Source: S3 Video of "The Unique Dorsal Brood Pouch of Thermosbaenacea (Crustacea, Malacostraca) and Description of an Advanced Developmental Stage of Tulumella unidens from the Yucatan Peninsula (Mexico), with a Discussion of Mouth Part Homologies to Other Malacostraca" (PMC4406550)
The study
Thermosbaenacea are small crustaceans of subterranean waters that carry their offspring on the back, under an enlarged carapace. The authors collected one ovigerous female of Tulumella unidens from an anchialine cave, filmed her alive, then fixed her and her young for electron microscopy to describe brooding and development.

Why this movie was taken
It is part of the live observations made in a Petri dish in the lab over a couple of hours before fixation. A single wild-caught, untreated female is seen through a dissecting microscope under LED light on a dark background, in one panel. There is no stain or fluorescent marker. The large rounded structure on her back is the carapace, modified as a brood pouch; it holds advanced developmental stages. Recording was at 60 frames per second; the playback rate is not stated, and no clock or scale bar is visible in the frames supplied.

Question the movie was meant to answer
How do the female's body and brood pouch move, if at all, and what happens to the young she carries?

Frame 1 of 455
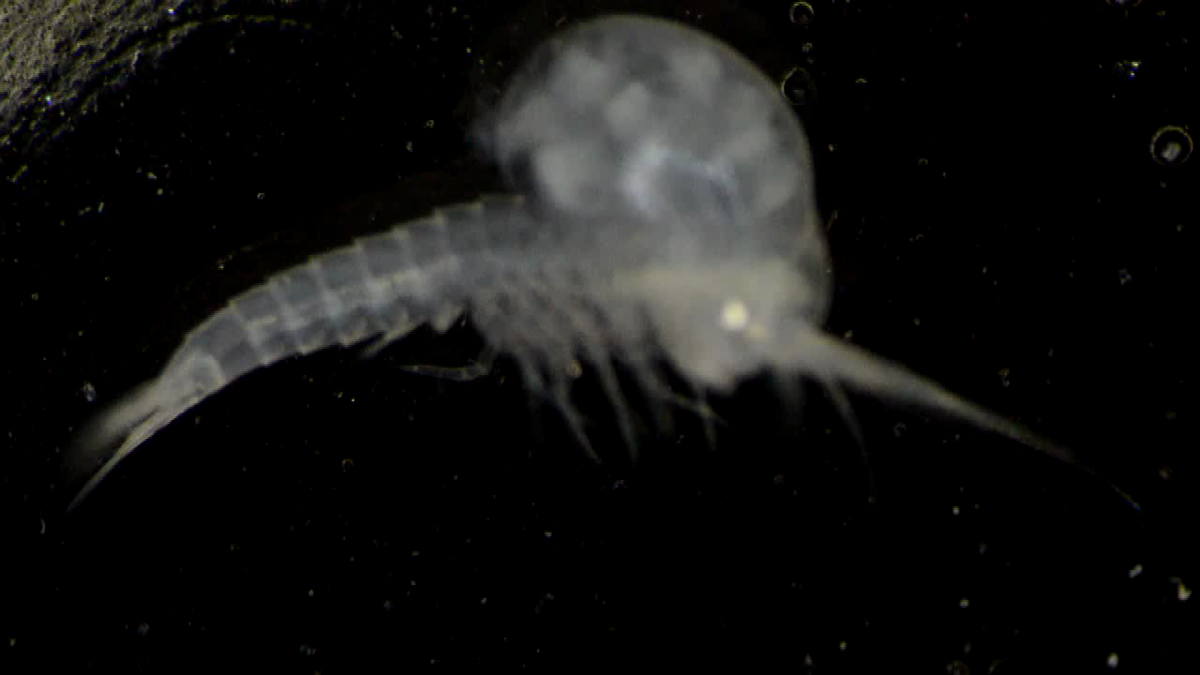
The animal is a female thermosbaenacean, a pale, cave-adapted crustacean that broods on her back, under a backward extension of the carapace [PMC12481149], rather than under her belly as other peracarids do. Her antennules and antennae reach forward from the head, slender thoracic legs hang beneath the trunk, and the segmented pleon bends down to the uropods and telson. The carapace, attached at the front of the thorax, has swollen into a dome that dwarfs the trunk beneath it. In thermosbaenaceans the space under the carapace is also considered a respiratory chamber, ventilated by the epipods of the maxillipeds, so brooding there probably keeps renewed water passing over the young.

She now holds several young: rounded, cloudy masses are packed inside the thin, transparent pouch wall, and the paler folded structure near its centre could be part of a juvenile or an internal membrane, which one frame cannot settle. A fainter cloudy patch lies just outside the rear margin of the dome; it could be part of one of the young or a fold of the pouch. Her pleon is arched and the legs are spread, but a still cannot show whether she is swimming or beating them. The bright spot in the head is unlikely to be a functional eye: a related species is completely eyeless [PMC12481149]; its identity is uncertain. The movie asks whether pouch and body move, and whether the young stay inside.

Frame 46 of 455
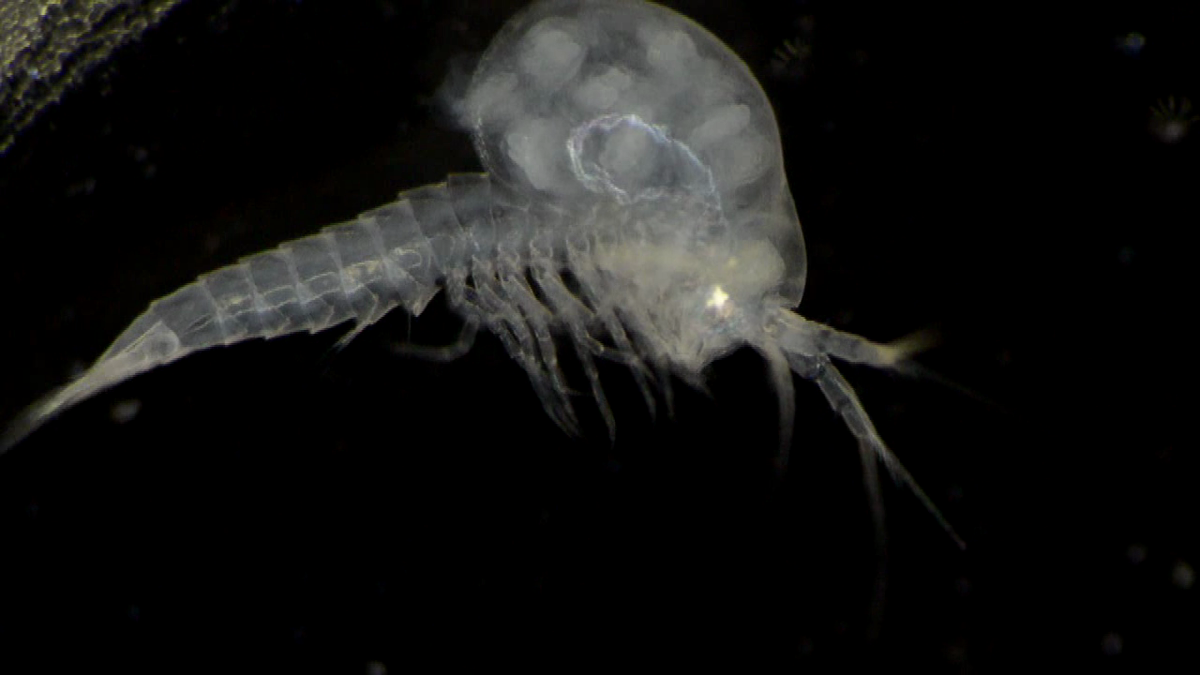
The female sweeps one head appendage beneath her head while the rest of her body stays almost still. One foremost appendage, probably an antennule because it carries two flagella, still points forward at frame 29, curls down and back below the head at 31, and by 35 has come to rest pointing obliquely down, where it stays; its partner remains forward. So abrupt and one-sided a change suggests muscles at its base driving a sensory limb, either to wipe it near the mouthparts or to sample the water from a new angle, rather than a swimming stroke by the legs. The pleon straightens slightly, and the thoracic legs show no clear beat.

The pouch keeps its domed shape and the young stay inside. Sharper focus, not development, now resolves them as separate oval bodies; none clearly shifts relative to its neighbours. The central structure proves to be a crinkled loop continuing toward the trunk, more like a membrane fold or carapace margin than a juvenile's outline, though its identity stays open. The granular strand now resolved in the pleon is probably gut or digestive gland.

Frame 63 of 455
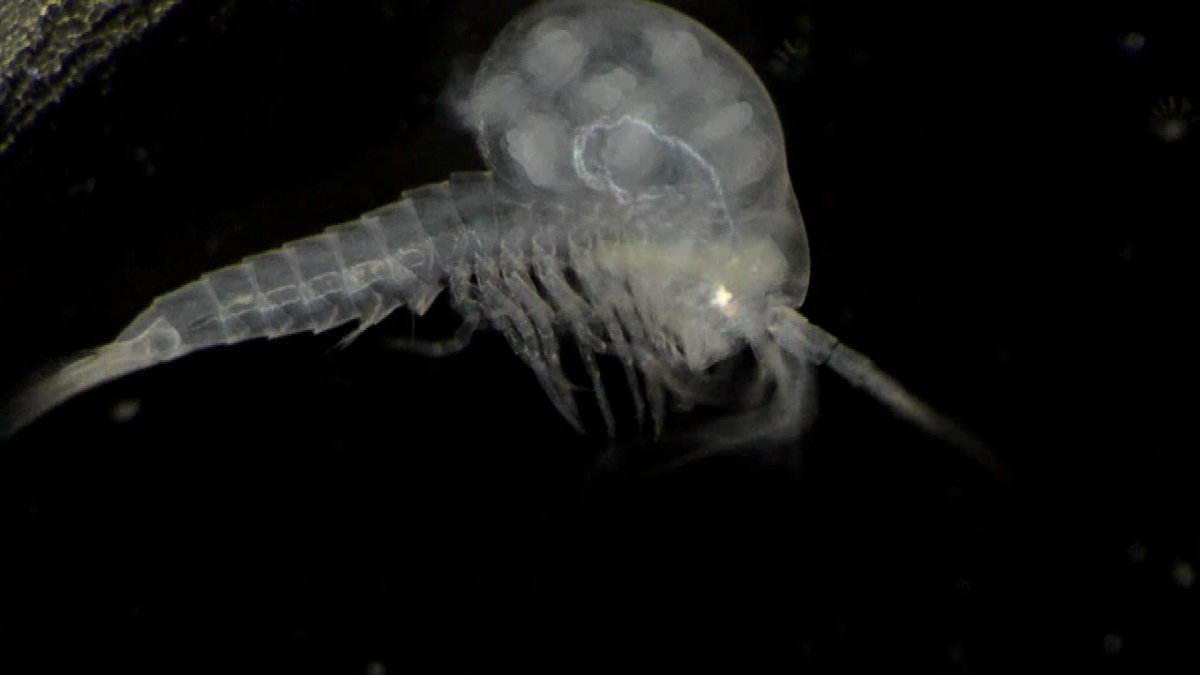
The female sweeps both antennules beneath her mouthparts in quick succession, one after the other. The lowered antennule holds still through frame 57 while its forward-pointing partner moves first: it bends down at frame 58, folds back so that its flagella lie under the mouthparts at 59 and 60, and is extended again by 62. Only then does the lowered one go, curling down at 62 and reaching back among the front legs by 63. Each sweep takes only about three to four frames. Such alternation brings the two sensory limbs in turn to the same place beneath the mouth, which suits grooming; in other crustaceans, antennules are drawn through mouthpart limbs to clean their sensory setae. Contact with the mouthparts is not resolved, so flicking or a search for food remains possible.

At the other end, the pleon keeps straightening and the tail lifts, mostly by frame 52, before the head appendages move. The uropods look broader, from either spreading or rotation. This slow extension suggests a postural adjustment rather than an escape flexion. The thoracic legs shift only slightly, without a clear swimming beat.

The pouch keeps its shape, and the oval young hold their places within it, so neither movement visibly disturbs the brood.

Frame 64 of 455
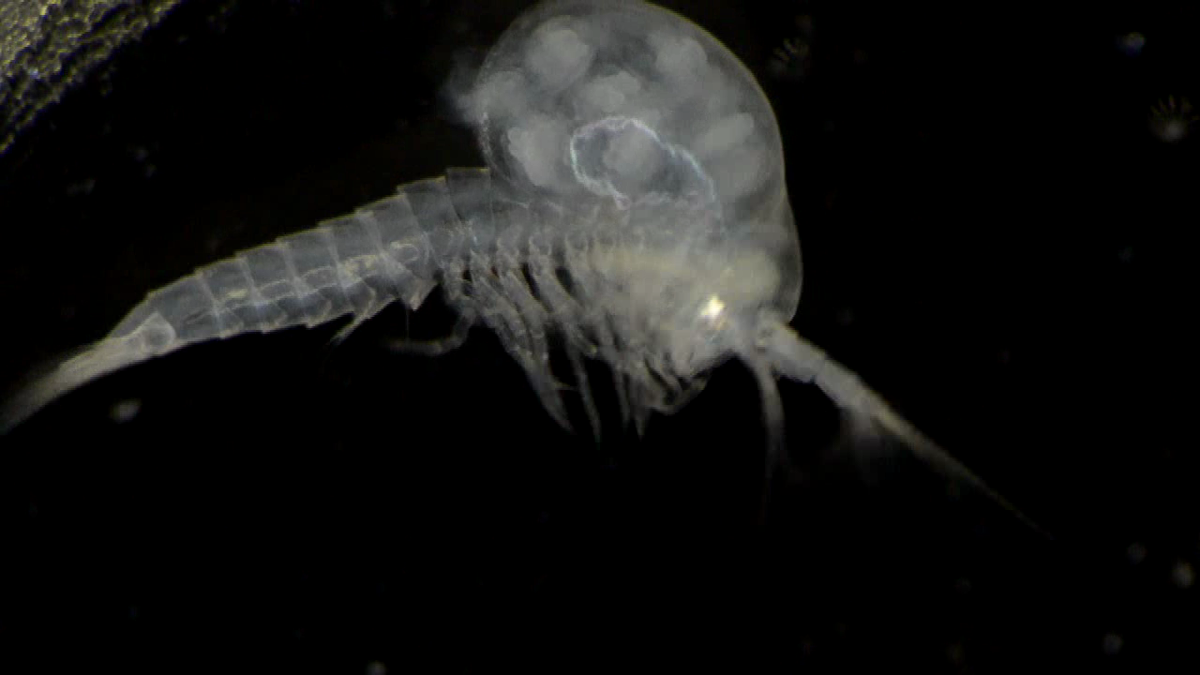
The female ends the backward sweep within a single frame. The blurred bundle beneath the mouthparts is gone. One antennule still points ahead, a blurred limb lies beside it, and a thinner limb, probably an antenna, hangs below the head. The blurred limb is probably the lowered antennule swinging forward again. So quick a release fits a brief flick or wipe better than the prolonged drawing-through typical of crustacean grooming, which weakens the earlier grooming reading without excluding it.

Her front end moves too: the head dips and shifts slightly backward, and the front thoracic legs gather rearward, with one curved limb now folded under the mouth. This may be recoil from the sweep or the start of a leg stroke; a single step cannot separate them.

The pouch follows, its front edge drawing back slightly while the internal loop shifts, so a small roll of the body or a slight squeeze is possible. The young remain packed inside, with no independent movement visible.

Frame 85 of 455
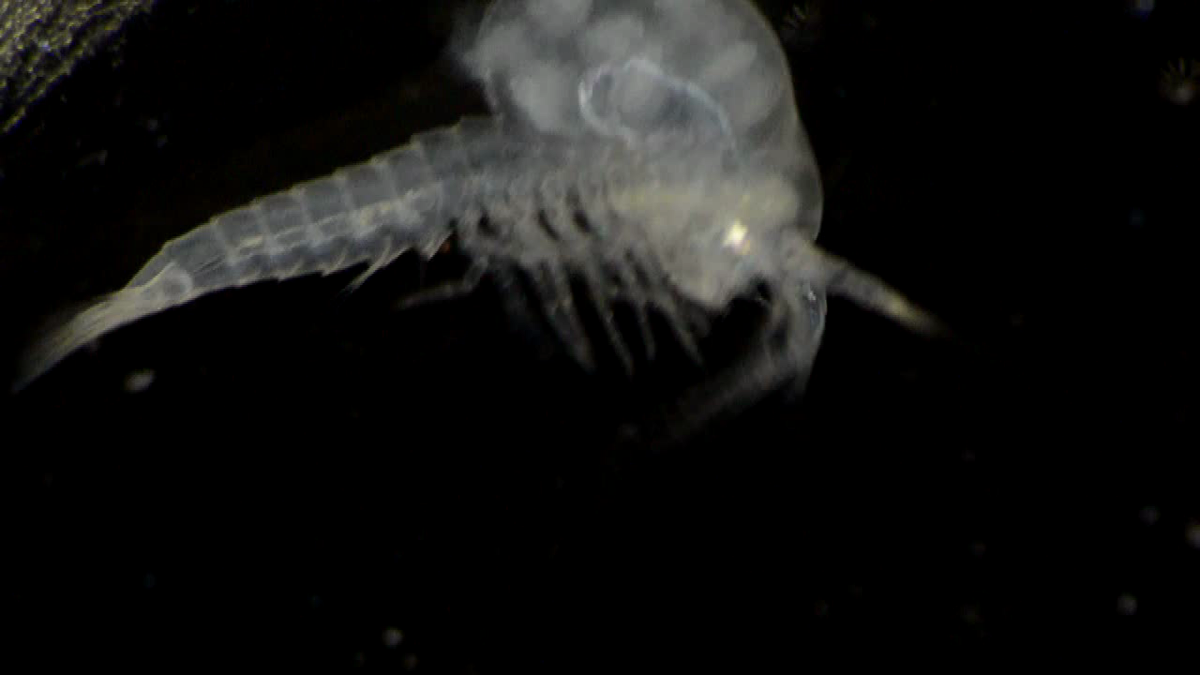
The female repeats the backward sweep of her head appendages after a pause. By frame 67 the blurred limb has settled beside its partner, supporting the earlier reading of an antennule swinging forward, and both stay extended through frame 81. By frame 85 a blurred bundle again curves down and back beneath the mouth, leaving one antennule ahead. Repetition makes grooming more plausible again, although repeated flicking or searching remains possible because contact with the mouthparts is not resolved.

Her head also rises more than her tail, suggesting that the body pitches upward with the sweep. The folded limb under the mouth opens out by frame 67 and the thoracic legs then hold nearly still, so the earlier shift did not begin a sustained leg beat.

The internal loop folds at its rear end between frames 67 and 75, then holds. A flexible membrane moving, or a slight body roll, could explain this. The young remain packed in place; frame 85's blur hides finer movement.

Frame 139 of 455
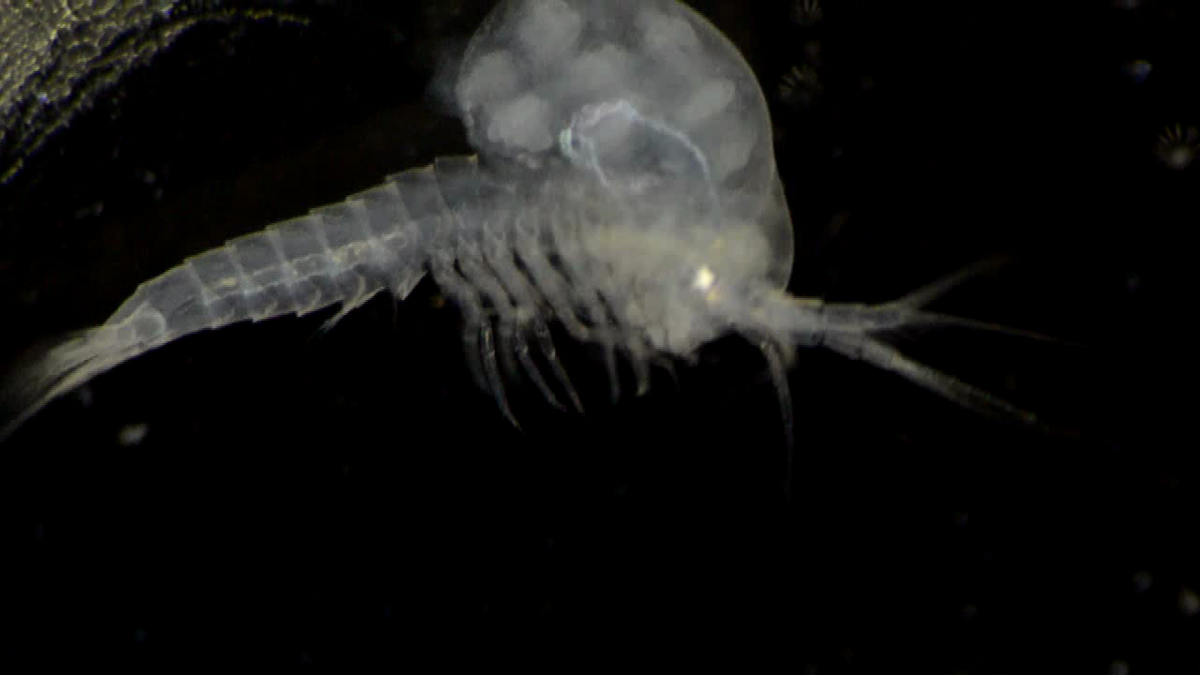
The female makes two more backward sweeps, and the second strengthens the case for grooming. The limb swept at frame 85 is forward again by 88; an antennule sweeps back at 92 and is out by 94, and another folds back at 100 and 101. From 102 to 106 its base swings forward while one flagellum stays bowed back, its end remaining beneath the mouthparts, and slides out only by 107. A limb simply flicked forward would straighten at once, so the flagellum is probably being held and drawn past setae there, although contact itself is not resolved. By frame 139 the antennules are fanned apart, probably back to sampling the water.

Relative to nearby particles, her head rises until frame 103 and then sinks partway back, while the tail moves little, so the pitching accompanies the bout; the rest of her descent is a shift of the view. The thoracic legs regroup into a backward-curved row without a clear swimming rhythm.

The pouch's internal loop opens and then folds again at its rear by frame 139, showing that it is pliable. A moving membrane, perhaps a ventilating maxilliped epipod, or body roll could do this. The young remain inside, without clear independent movement.

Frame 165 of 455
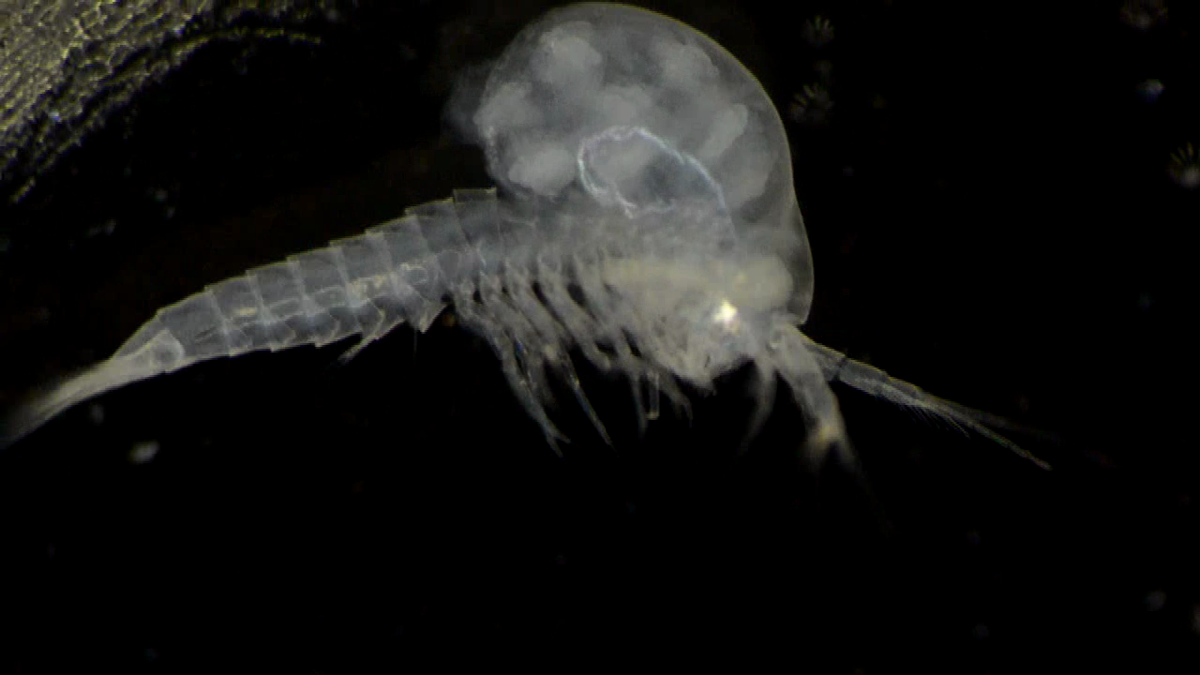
The female ends the fanned posture with a short fold of one antennule beneath her head, then lowers it and holds it there. The upper antennule comes down over its partner by frame 143, is doubled back toward the mouthparts at 144 and 145, and lies beside its partner again by 146. A thin limb, probably an antenna, stays looped beneath the mouthparts through about 149, so more than one head limb visits that place. By frame 152 the antennule bends steeply below the head and stays there while its partner remains extended. Its flagella now hang ahead of the mouthparts rather than under them, so the hold itself looks more like a pause, sampling or probing than grooming. A similar lowered hold followed the first sweep and lasted until the next, so it may be a rest between wipes.

Relative to nearby particles, her head keeps sinking more than her tail, pitching the body downward. The uropods draw into a narrower bundle late, by frame 165, through closing or body roll. The thoracic legs shift slightly without a clear swimming beat.

The pouch's internal loop opens between frames 143 and 148, as the antennules drop, then stays open. That timing favours body movement or roll over regular ventilation, although beats between sampled frames could be missed. The young keep their arrangement, with no independent movement visible.

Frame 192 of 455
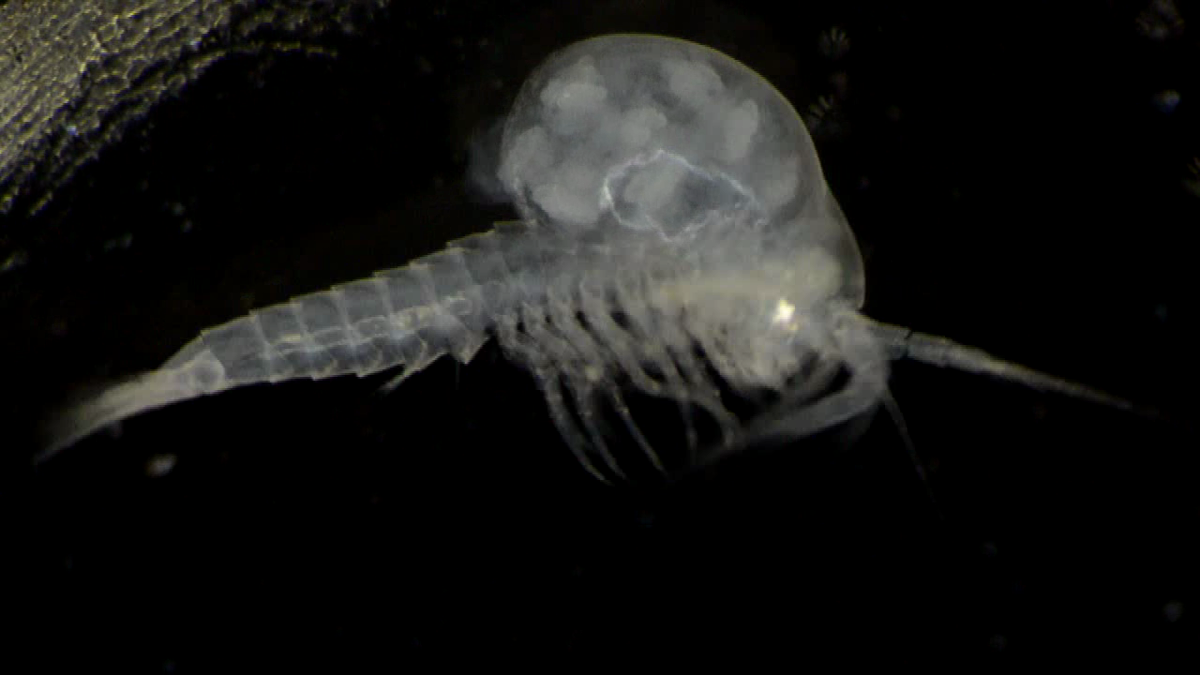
The female goes from holding one antennule lowered straight into another backward sweep, so this posture again ends in a sweep. The limb stays bent below her head through frame 190 while its partner rises toward the horizontal. At 191 it curls down, and by frame 192 a blurred, curved limb, probably that antennule, reaches back under the mouthparts among the front legs. Such a path would let setae there wipe it, which fits grooming, though contact is still not resolved.

Her head lifts and moves forward relative to a nearby particle mainly between frames 187 and 192, again linking upward pitching with the sweep. The thoracic legs rearrange earlier: a front pair extends beneath the mouth by frame 179 and then holds, without a repeating swimming stroke.

The pouch's internal loop keeps its shape until about frame 187, then its front limb shortens and folds toward the trunk during the sweep. This timing again favours body movement or roll over regular ventilation. The young stay packed inside, with no clear independent movement.

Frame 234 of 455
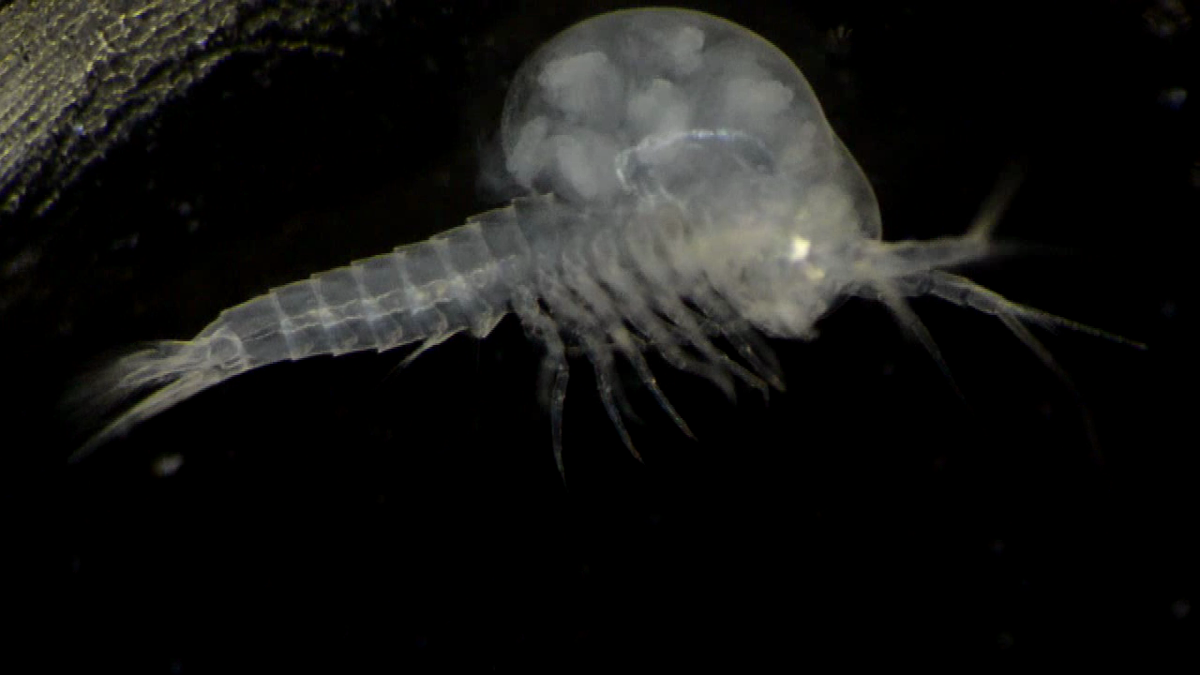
The female follows this sweep at once with at least one more, then settles into a spread posture and holds it. At frames 193 and 194 the first antennule's base swings forward while its flagellum stays bowed back to the mouthparts, as if drawn past them. An antennule curls down and back again at 195 and 196, a limb is still folding below the head at 197 and 198, and only by 199 do both antennules point forward. By frame 201 they have separated, one angled downward and the other with a flagellum turned up. A bout of repeated wipes followed by an open sensory posture fits grooming, then sampling of the water, though contact is not resolved.

Her head keeps rising relative to a nearby particle until about frame 213, well after the limbs' release, and more than the tail does, so the pitching outlasts the bout and may be a postural adjustment. A rear thoracic leg swings back under the pleon at 200 to 202 and hangs forward again by 204, a single stroke that may help the adjustment; the other legs reach farther forward by 206, then hold without beating.

Between frames 199 and 206 the uropods fan apart and the pouch's closed loop becomes an arch. Together with the separating antennules, this favours a body roll, though active spreading may contribute. The young stay packed inside without clear independent movement.

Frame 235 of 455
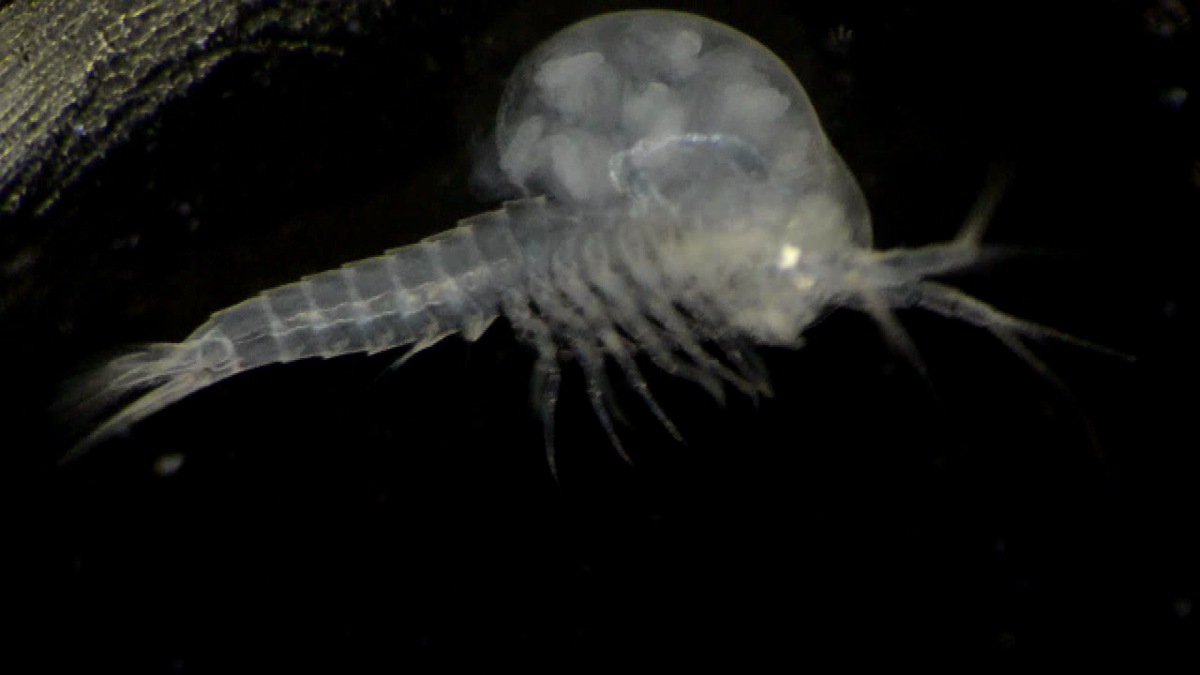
The female jolts backward as one unit, ending the still, spread posture. Her head, pouch and tail all shift tailward by a similar small amount while a nearby particle stays put, so the animal herself moves rather than the view. Her head also dips slightly and her tail hardly changes height, a small downward pitch added to the backward slide.

What drives it is not visible. Her thoracic legs keep nearly the same arrangement relative to the trunk, and her pleon does not flex, so neither a clear leg stroke nor a tail flip accounts for it. The thin limb hanging below the head, probably an antenna, blurs and swings slightly rearward, more than the antennules do. This could be the start of another sweep with the body recoiling, but a brief push by the legs or a water disturbance is also possible.

The pouch keeps its dome, the internal arch its shape, and the young travel with her in their places, so the jolt does not visibly disturb the brood.

